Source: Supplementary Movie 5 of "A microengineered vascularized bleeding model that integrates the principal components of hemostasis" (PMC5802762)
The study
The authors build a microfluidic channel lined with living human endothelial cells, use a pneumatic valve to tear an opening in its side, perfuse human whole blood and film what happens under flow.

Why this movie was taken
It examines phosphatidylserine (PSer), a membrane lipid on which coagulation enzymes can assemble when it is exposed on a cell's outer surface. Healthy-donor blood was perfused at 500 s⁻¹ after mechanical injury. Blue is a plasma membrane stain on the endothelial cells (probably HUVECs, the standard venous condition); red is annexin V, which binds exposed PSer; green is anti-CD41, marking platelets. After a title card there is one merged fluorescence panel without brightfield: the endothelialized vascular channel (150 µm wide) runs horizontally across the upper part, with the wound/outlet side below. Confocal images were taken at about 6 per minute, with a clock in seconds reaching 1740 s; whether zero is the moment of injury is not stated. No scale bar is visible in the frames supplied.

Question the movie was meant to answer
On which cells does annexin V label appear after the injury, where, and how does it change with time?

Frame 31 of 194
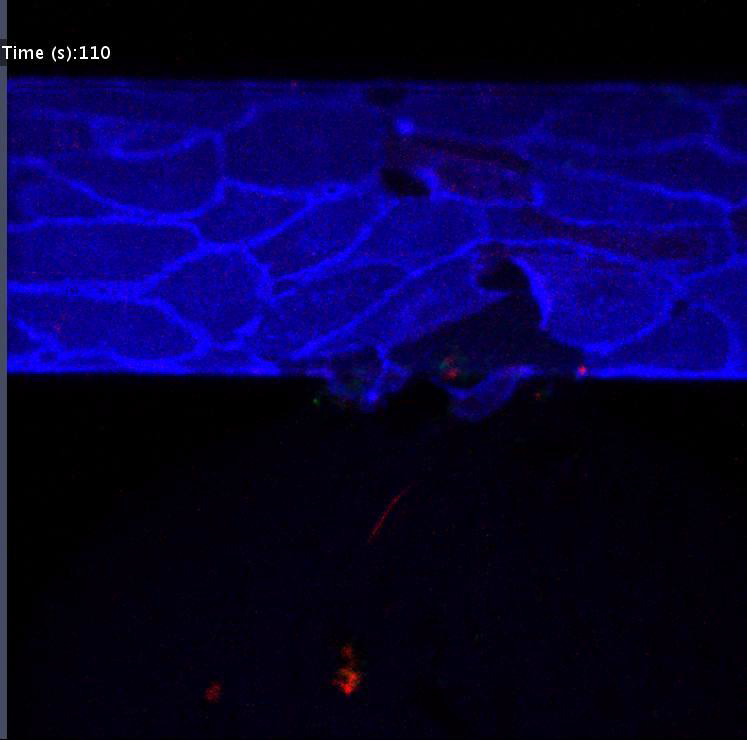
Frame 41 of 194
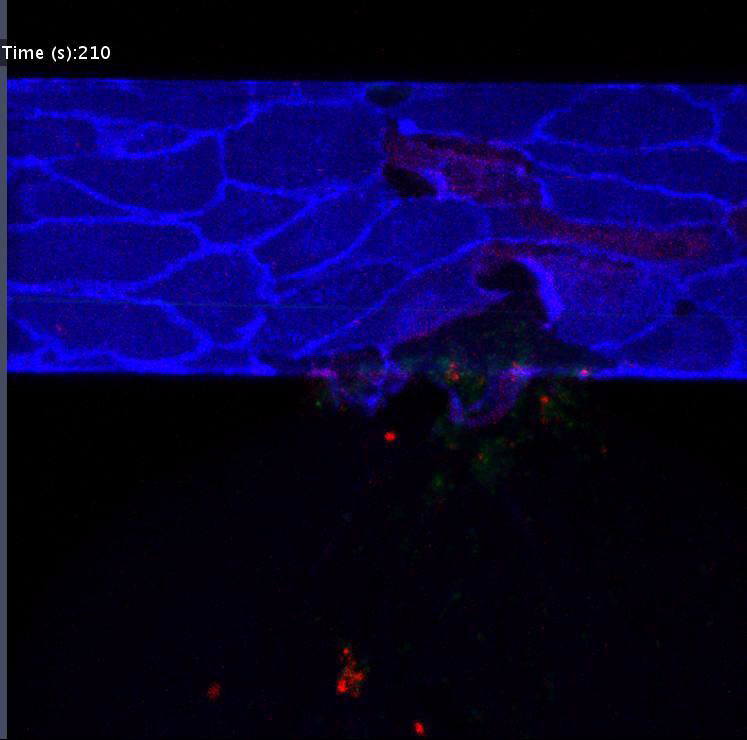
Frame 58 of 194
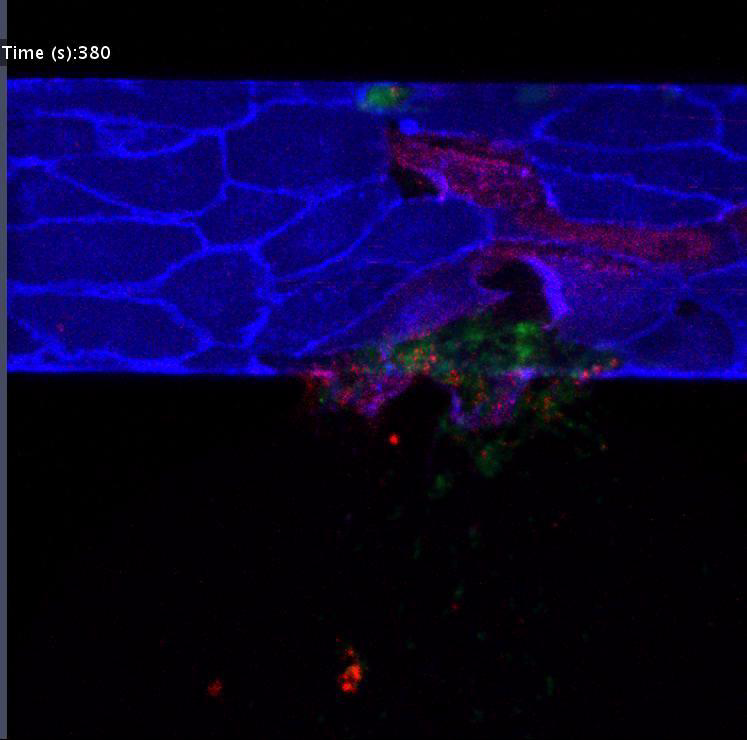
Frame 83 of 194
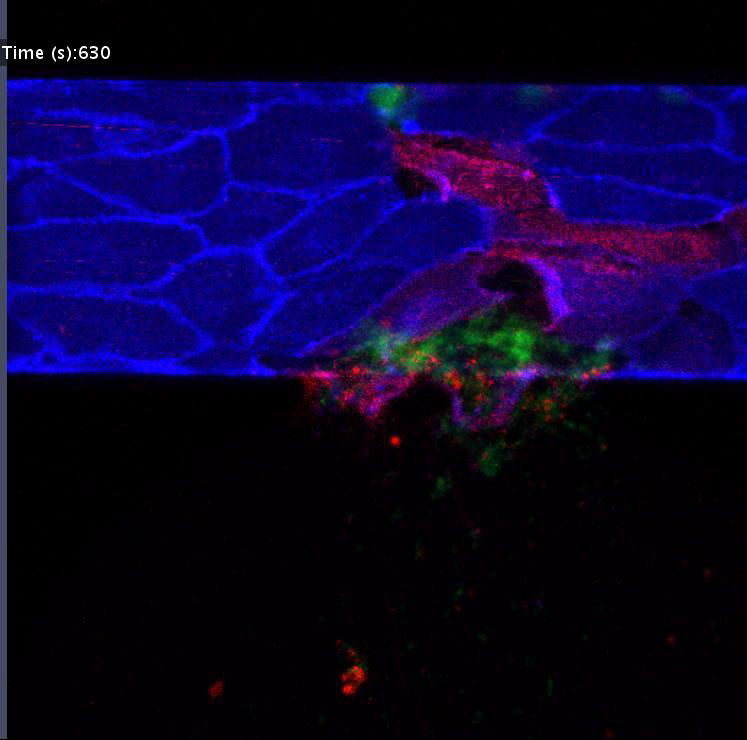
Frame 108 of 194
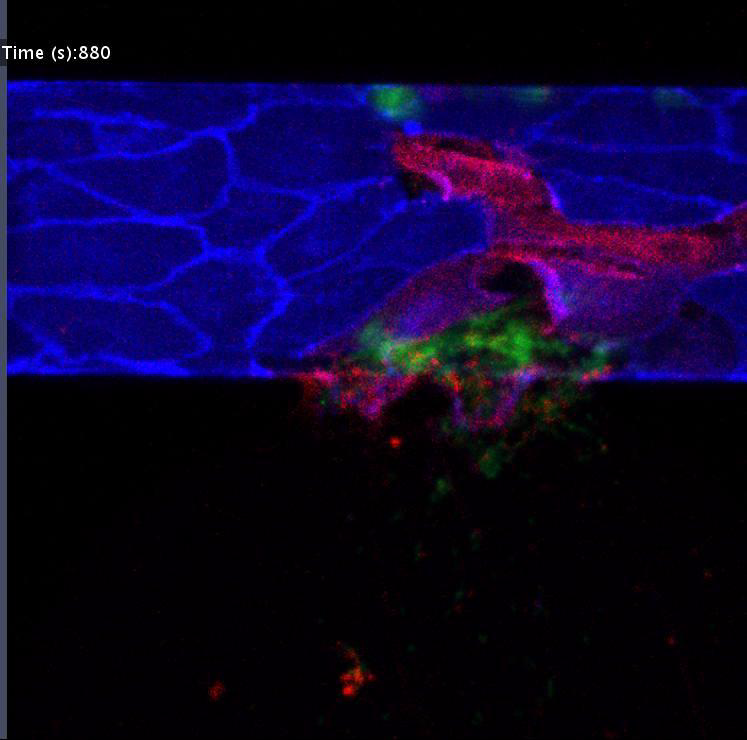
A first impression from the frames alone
Apparently uninjured endothelium slowly remodels its junctions, with several borders shifting toward the wound. Seen: the close-ups show that these distant cells are not static. The right-hand border of the upper cell starts as a short, nearly straight line and becomes a rounded, outward-bulging curve. Its lower continuation becomes faint and ruffled, and a nearby short junction thickens. The right border of the polygonal cell also moves toward the wound, by several micrometres judged by eye. The isolated annexin V spot in the outlet stays put, which argues against stage drift. The notes describe distant cells only as annexin V-negative. Inference: these cells may be spreading toward the defect, relaxing after the sheet lost tension at the tear, or responding to thrombin or altered shear. Endothelial wound responses usually take hours, so border movement within 30 minutes would link sealing to early repair.

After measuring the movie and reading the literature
A few intact vessel-lining cells shift their borders
In one film of a bleeding artificial vessel, 3 of 11 measured cell borders away from the tear moved more than 2 micrometres in 26 minutes, but once microscope drift is removed the uninjured cells as a group do not move toward the wound.

The test that would decide cause is missing: the opened movies hold no unwounded perfused channel, and only a membrane dye was imaged. The minute before injury was measured, but movement over 30 s is at the noise level both before and after. What follows is therefore about what moved, not why.

One annexin-negative cell upstream of the wound clearly moves its right border. After alignment to the device it advances 6.7-8.2 um in 26 minutes, changing from straight to rounded, while the continuation below fades. Motion is gradual. Of 11 hand-picked borders, 3 move more than 2 um, 3 move 0.9-1.5 um, and 5 move 0.6 um or less. Two of the 3 movers go to the wound side and one goes away. The polygonal cell bulges at a corner by eye, but its border profiles move only 0.9-1.4 um. The image gets sharper, not blurrier, and no frames repeat.

The first reader's argument against drift is wrong. The outlet spot moves about 3 px right and 4 px down, as do fixed brightfield features of the same experiment in Movie 6. This explains most of the common rightward shift.

The wound-directed reading is not supported for the uninjured group: 114 of 224 upstream and 22 of 46 downstream annexin-negative patches move toward the wound, with medians near zero. Speed is unrelated to distance. I had concluded that downstream cells move away; that came from injured cells and is withdrawn. Against my reading, upstream non-overlapping patches lean slightly toward the wound, and Movie 8 does so upstream; with the left red clump as reference the layer would instead appear to slide downstream.

Local border movement also occurs in Movies 8 and 9, slower in haemophilia blood (Movie 9), without a common direction.

The paper does not discuss this in the passages read; Fig. 4 prints stills of the experiment, and Supplementary Fig. 5 is another experiment. The nearest paper opened shows that confluent HUVECs constantly extend and withdraw local lamellipodia; related work shows junction remodelling that lets neighbours move past each other.

I judge ordinary endothelial motility plus stage drift about 70% likely. That is an inference. A repair response by the single upper cell remains possible but untested.

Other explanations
1. Stage drift or focus alone: explains about 3 of the 4.5-4.9 px common shift but not one border moving 13-16 px while 5 of 11 move under 0.7 um. Rejected as the whole account. 
2. Directed spreading to the defect: needs wound-directed motion on both sides and more near the wound. 114/224 and 22/46, no distance trend. About 7% as a tissue response; a response by the single upper cell is not excluded. 
3. Downstream bias from blood flow: corrected dx in annexin-negative patches +0.9 um upstream, -0.05 um downstream. About 10% as main cause; it would rise if the red-clump reference were right (+2.2 and +1.3 um). Flow taken as left to right from Fig. 1c and streak slope (inference). 
4. Sheet recoil: the wound's right edge and an injured-chain edge move away fast and then stop (2 edges, kymographs not corrected in x). Including injured cells gives downstream 29% toward the wound; excluding them removes this, so it belongs to injured cells. It does not fit the steady upper border. 
5. Thrombin or altered shear: not testable here; movement in haemophilia blood argues weakly against thrombin being required.

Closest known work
Nearest: PMC4320108 (opened): confluent HUVECs, mostly stationary, continually form and withdraw local lamellipodia around their edges. Same: local border activity within minutes in a confluent HUVEC layer. Differs: static culture, no wound or blood, actin reporter. Left as new: only that one border can travel 7-8 um in 26 min beside a bleeding wound in flowing blood, in one film. 
PMC5738342 (opened): junctional lamellipodia remodel junctions and let adjacent HUVECs move past each other; after a scratch most followers move directionally, some backward. Hours, no blood. 
PMC7815704 (opened): review of permanent junction remodelling, including wound healing and shear adaptation. 
PMC3167843 (opened): epithelial sheet retracts from a fresh wound within minutes; like the injured edges only. 
PMC13731646 (opened): microvascular cells migrate against flow in shear gradients; no upstream bias here. 
PMC6119192 (abstract only): junction-based lamellipodia in vivo.

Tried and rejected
Raw tracking suggested a rightward sheet drift of 4.5-4.9 px on both sides; brightfield showed most is stage movement. Red debris disagreed (left clump +0.3 px, spot +3.3, right clump +3.6), so brightfield was preferred and the alternative reported. I first concluded that downstream cells move away from the wound; excluding annexin-positive patches removed that, and it is withdrawn for uninjured cells. 'Most other borders under 1 um' is also withdrawn (5 of 11 clearly are). The bead near the injured chain moves +2.1 um after correction and is not a fixed reference. Pre-injury baseline was uninformative. Scripts failed; a brightfield match on the right arc failed; Movie 1 unusable.

